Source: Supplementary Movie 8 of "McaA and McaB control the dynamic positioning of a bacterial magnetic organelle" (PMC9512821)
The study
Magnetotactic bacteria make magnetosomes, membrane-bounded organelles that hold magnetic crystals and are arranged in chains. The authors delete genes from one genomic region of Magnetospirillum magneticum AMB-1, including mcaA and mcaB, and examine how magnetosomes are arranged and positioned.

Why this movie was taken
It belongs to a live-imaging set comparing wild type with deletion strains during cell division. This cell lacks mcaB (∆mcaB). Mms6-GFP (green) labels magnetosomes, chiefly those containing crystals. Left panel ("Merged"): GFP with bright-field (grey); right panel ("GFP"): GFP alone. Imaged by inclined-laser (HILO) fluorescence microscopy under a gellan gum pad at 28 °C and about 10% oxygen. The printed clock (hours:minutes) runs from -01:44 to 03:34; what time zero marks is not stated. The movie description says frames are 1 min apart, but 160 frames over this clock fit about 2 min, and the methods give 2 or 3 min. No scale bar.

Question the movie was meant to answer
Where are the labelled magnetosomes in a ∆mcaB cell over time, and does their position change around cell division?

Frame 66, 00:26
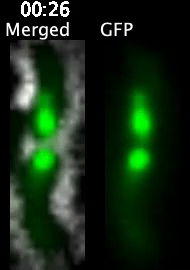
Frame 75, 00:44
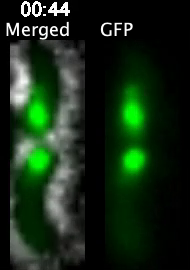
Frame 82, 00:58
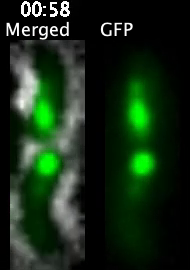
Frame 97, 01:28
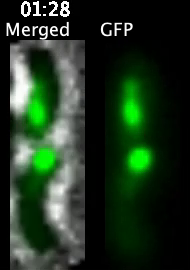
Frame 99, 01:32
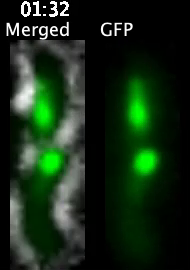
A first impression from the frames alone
Only one half of the split magnetosome group recentres, in two steps with a pause of more than an hour. Seen: cluster spacing rises between about 00:26 and 01:08, plateaus or falls back, then rises again between about 02:52 and 03:30. Each time the elongated cluster comes closer to its old pole, while the round one keeps its distance from its own. Known: both halves recentre in MSR-1, magnetosomes stay static in wild-type AMB-1, and the notes report two-sided movement in this study's ∆MIS and ∆mcaA movies. Inference: repositioning is possible without McaB but may depend on each daughter's scaffold or on intermittent engagement with MamK. The one-sided, stepwise pattern is not explained by the background.

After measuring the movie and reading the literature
Only one daughter's magnetosome cluster recentres, in steps
In one dividing magnetic bacterium lacking the gene mcaB, one daughter's cluster of magnetic organelles moved away from the division site in two bouts with a long stall between, while the sister's cluster stayed at its newly made pole; the paper already reports and plots this incomplete, unsynchronised movement.

What could not be tested comes first. Neither old pole could be located, MamK is unlabelled, there is one focal plane, and only 1 of 2 ∆mcaB movies could be scored, because the daughters in Movie 11 fold over each other. Everything below concerns one cell.

In that cell the magnetosome group splits at division, and the halves then behave differently. Spacing rises from about 40 to 52 px by 1.2 h, falls to 42 px near 2.5 h, and returns to about 52 px by 3.5 h, against frame noise of about 1 px. I registered each daughter's bright-field image separately, with six choices of window and reference. In all six the elongated cluster advances about 14 px, stalls, then advances about 9 px. Both its edges move, and the cell bodies keep their offset to about 2 px.

Two parts of the first reader's account weaken. The round cluster does not keep its place: it shifts 8-11 px toward the new pole and about 13 px sideways. And the elongated cluster's small retreat of 3-5 px is no larger than the apparent drift of static WT clusters by the same method. Measured from the junction instead, the round cluster hardly moves and the elongated one falls back about 11 px, so the cause of the mid-movie narrowing depends on the reference.

Stalling is not peculiar to this strain. In ∆MIS one cluster pauses from about 0.5 to 1.3 h and then advances, and the other retreats before a late advance; in ∆mcaA one retreats by up to 10 px, with noisier registration. What differs is one-sidedness: both halves move apart in 2 of 2 short mutant controls, and none recentres in the WT movie.

The paper already says that ∆mcaB displacements are incomplete, unsynchronised and randomly positioned, with McaA impeding positioning. Fig. 8d plots this cell, and its upper trace rises, sags and rises again while the lower stays nearly flat. The second rise is visible but undiscussed in the passages read. In MSR-1, chains normally recentre within about an hour, and a MamK ATPase mutant mostly fails to; WT AMB-1 magnetosomes stay static. Later work finds MamK bleach spots moving in inconsistent directions between cells, compatible with irregular repositioning but no test of it.

I conclude that the one-sided, two-bout movement is real in this cell, its main content is in print, and the proposed scaffold or intermittent-MamK mechanism is untested.

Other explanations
(Not mutually exclusive.) (1) Tilt, focus or cell-shape change makes the steps (about 20%). For: single plane, helical cell, rounding pole, WT drift of about 5 px by the same method, reference-dependent narrowing. Against: advances of about 14 and 9 px exceed that drift; cell offset constant. Not excluded: needs 3-D data. (2) Saturation, bleaching or threshold artefact (about 5%). For: saturated display, falling signal. Against: cluster edges at levels 60, 80 and 150 agree in direction. (3) Weakly anchored, random drift rather than driven bouts (about 30%). For: one cell; paper's 'randomly positioned'. Against: both advances have the same direction, weak evidence at n=1. (4) Daughter-specific scaffold or intermittent MamK engagement, the first reader's idea (about 20%): neither supported nor excluded. Needed tests, not runnable here: many ∆mcaB divisions, labelled MamK, ∆mcaB ∆mamK.

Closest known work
Nearest: PMC9512821 (source, opened): same cell, same incomplete and asynchronous movement. Left as new: only the two-bout timing and the round cluster's 8-11 px shift toward the new pole, in one cell. PMC5059902 (opened, passages): MSR-1 chains move pole to midcell at 18.4 nm/min in about 61 min; MamK D161A chains mostly do not recentre, with late random displacement in a minority. Same: failed or late recentring; differs: species, mutation. PMC5550748 (opened, passages): WT AMB-1 magnetosomes static through the cycle, mostly dynamic without MamK. PMC13170167 (opened, passages): McaA and MamK interact; bleach-spot directions vary between cells; no ∆mcaB division movie found in passages read. PMC12642318 (its preprint): listed, not opened.

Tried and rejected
Old-pole distances: GFP haze hits the panel edge, bright-field edge search returned 0 valid frames. Junction reference: correlation roughly 0.6-0.8 early, and it shifts relative to both bodies; its contrary result is reported, not discarded. WT raw spacing: fell from about 100 px at time zero to 67 px, which looked like movement; the clip's display and field jump at zero, and after registration each WT cluster moves only about 5-7 px. My earlier statement that ∆mcaA moves 'more smoothly' is withdrawn. Movie 11: cells fold around 02:14-02:18, so axial positions are not interpretable. No scale bar, so values are in pixels. Reporting Summary requested as a movie by mistake.

